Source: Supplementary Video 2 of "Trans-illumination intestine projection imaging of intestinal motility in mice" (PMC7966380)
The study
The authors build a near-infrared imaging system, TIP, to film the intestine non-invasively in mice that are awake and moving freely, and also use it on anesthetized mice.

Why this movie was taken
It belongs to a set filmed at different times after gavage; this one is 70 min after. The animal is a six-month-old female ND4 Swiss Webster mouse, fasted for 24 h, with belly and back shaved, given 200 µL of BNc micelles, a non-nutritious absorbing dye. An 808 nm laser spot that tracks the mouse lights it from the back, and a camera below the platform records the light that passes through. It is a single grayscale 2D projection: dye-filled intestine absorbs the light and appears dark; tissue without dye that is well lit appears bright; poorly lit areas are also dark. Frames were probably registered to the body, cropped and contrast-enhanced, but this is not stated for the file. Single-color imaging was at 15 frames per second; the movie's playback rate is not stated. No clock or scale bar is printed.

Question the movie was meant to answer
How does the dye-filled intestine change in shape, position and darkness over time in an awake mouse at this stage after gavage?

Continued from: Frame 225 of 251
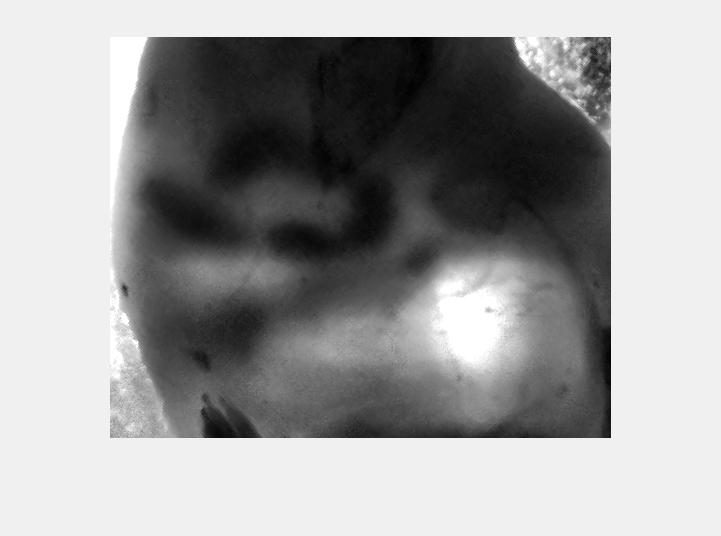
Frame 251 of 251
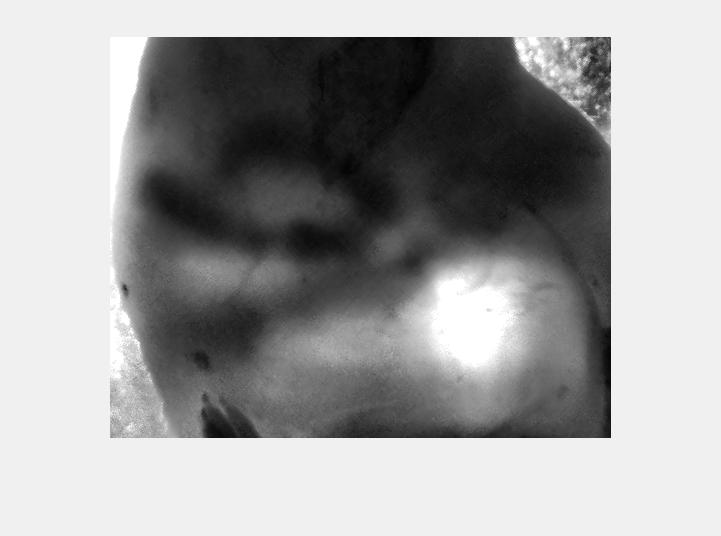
The circular muscle runs through the exchange again and ends by closing the lower corner of the bend. Dye first rejoins limb and bend, then collects in the corner while a narrowing divides it from a small mid-limb pool and the upright bend draws inward, opening a bright wedge outside it. The limb then refills, and a neck forms beside a full bend before opening again. Finally the corner pales, leaving a dense central pool beside a long flank band. Squeezing there probably displaced dye both ways, and the small loop beside the laser spot darkens, as in most earlier closures.

The bend narrows twice, about 16 frames apart, first in its upright part and then lower, in the corner. Across the movie each ring tends to re-form a little nearer the flank than its predecessor, about an eighth of the spacing between neighbouring rings, so the rhythm repeats while the sites creep.

Dye is still divided and recombined within the same loop as at the start. Squeezes close at alternating sites and hardly move while closed, so the movie supports vigorous segmentation at 70 min rather than propagating contractions. The one lasting shift is the flank end of the dye, which now reaches the body wall; that may be slow spread or a moved loop, so net transport is still not demonstrated.

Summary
The gut is a muscular tube in which interstitial cells of Cajal pace smooth muscle and enteric neurons shape its contractions. Here a bent, dye-filled loop, probably small intestine, repeatedly divided and rejoined its contents. It began with two pools joined by a neck (frame 1). By frame 75 a waist nearer the flank had isolated a central pool, and by frame 111 the limb had rejoined with a neck beside the bend. Two or more rings are often closed at once, and the next rings close between them, where the pools had been, about half a cycle later. A squeeze returns near the same site after about 15 frames (15.4 ± 2.1). The bend is squeezed in most rounds (strongly near frames 45, 61, 87 and 143), and the lower corner again at frames 174 and 251.

Alternating rings of circular muscle explain this best. Each squeeze lasts about five frames and hardly moves while closed, whereas a wave linking neighbouring sites would have to travel about half the ring spacing in that time; this makes short propagating contractions unlikely, though some loop sliding remains possible. Segmentation elsewhere is likewise built of stationary or very short-distance contractions (PMC3989585). Skin marks barely moved, so whole-body motion is an unlikely cause. Only frame numbers are given because the playback rate is unknown; at 15 frames per second the movie would last about 17 seconds.

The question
The movie answers partly. Shape changes are clear: the same bowel region alternates between a nearly continuous band (frames 31 and 84) and separate pools (frames 75, 117 and 251). Constriction sites alternate between flank, mid-limb, neck, corner and upright bend, and creep slightly toward the flank from cycle to cycle. Position changes lastingly in one place: the flank end of the dye advances toward the body wall in steps, mostly before frame 161, by about half the spacing between two rings. Local darkness rises and falls as pools gather and spread, but changing illumination and overlapping loops prevent it from measuring dye amount. The movie shows local redistribution, best explained as mixing. It does not establish net transport, contraction direction relative to the anus, or which intestinal segment this is.

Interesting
First, the roughly 15-frame rhythm would be about 58 cycles per minute at 15 frames per second, against about 40 per minute reported for proximal bowel in awake mice (PMC7817771). Either this bowel is fast or the file plays about one and a half times too fast. I am sure of the recurrence but unsure of its rate. Timestamped imaging with simultaneous electrical recording would settle it, as would mice lacking functional interstitial cells of Cajal for the pacing.

Second, the flank end of the dye reaches the body wall by frame 251 and does not retreat after about frame 161. Slow net spread may underlie the mixing, or the loop may have swung outward. The change is clear, but its cause is uncertain. Longer recordings with calibrated absorption, or a second view, could separate these.

Third, the small loop beside the laser spot darkens when the lower corner of the bend pales and fades when it fills, for most of the movie, but bears no steady relation to the upright bend. Dye may pass between them, or the swelling corner may push or cover its neighbour. The link is well supported up to about frame 200 and weaker later; its cause is a guess. Three-dimensional imaging would show whether the two are connected.

Fourth, the faint patch below the main loop, toward the flank, changes little while the loop contracts vigorously. It may be a quieter segment, such as cecum, or simply too deep to resolve. My confidence is low. Dissection or anatomical imaging straight after recording would identify it.

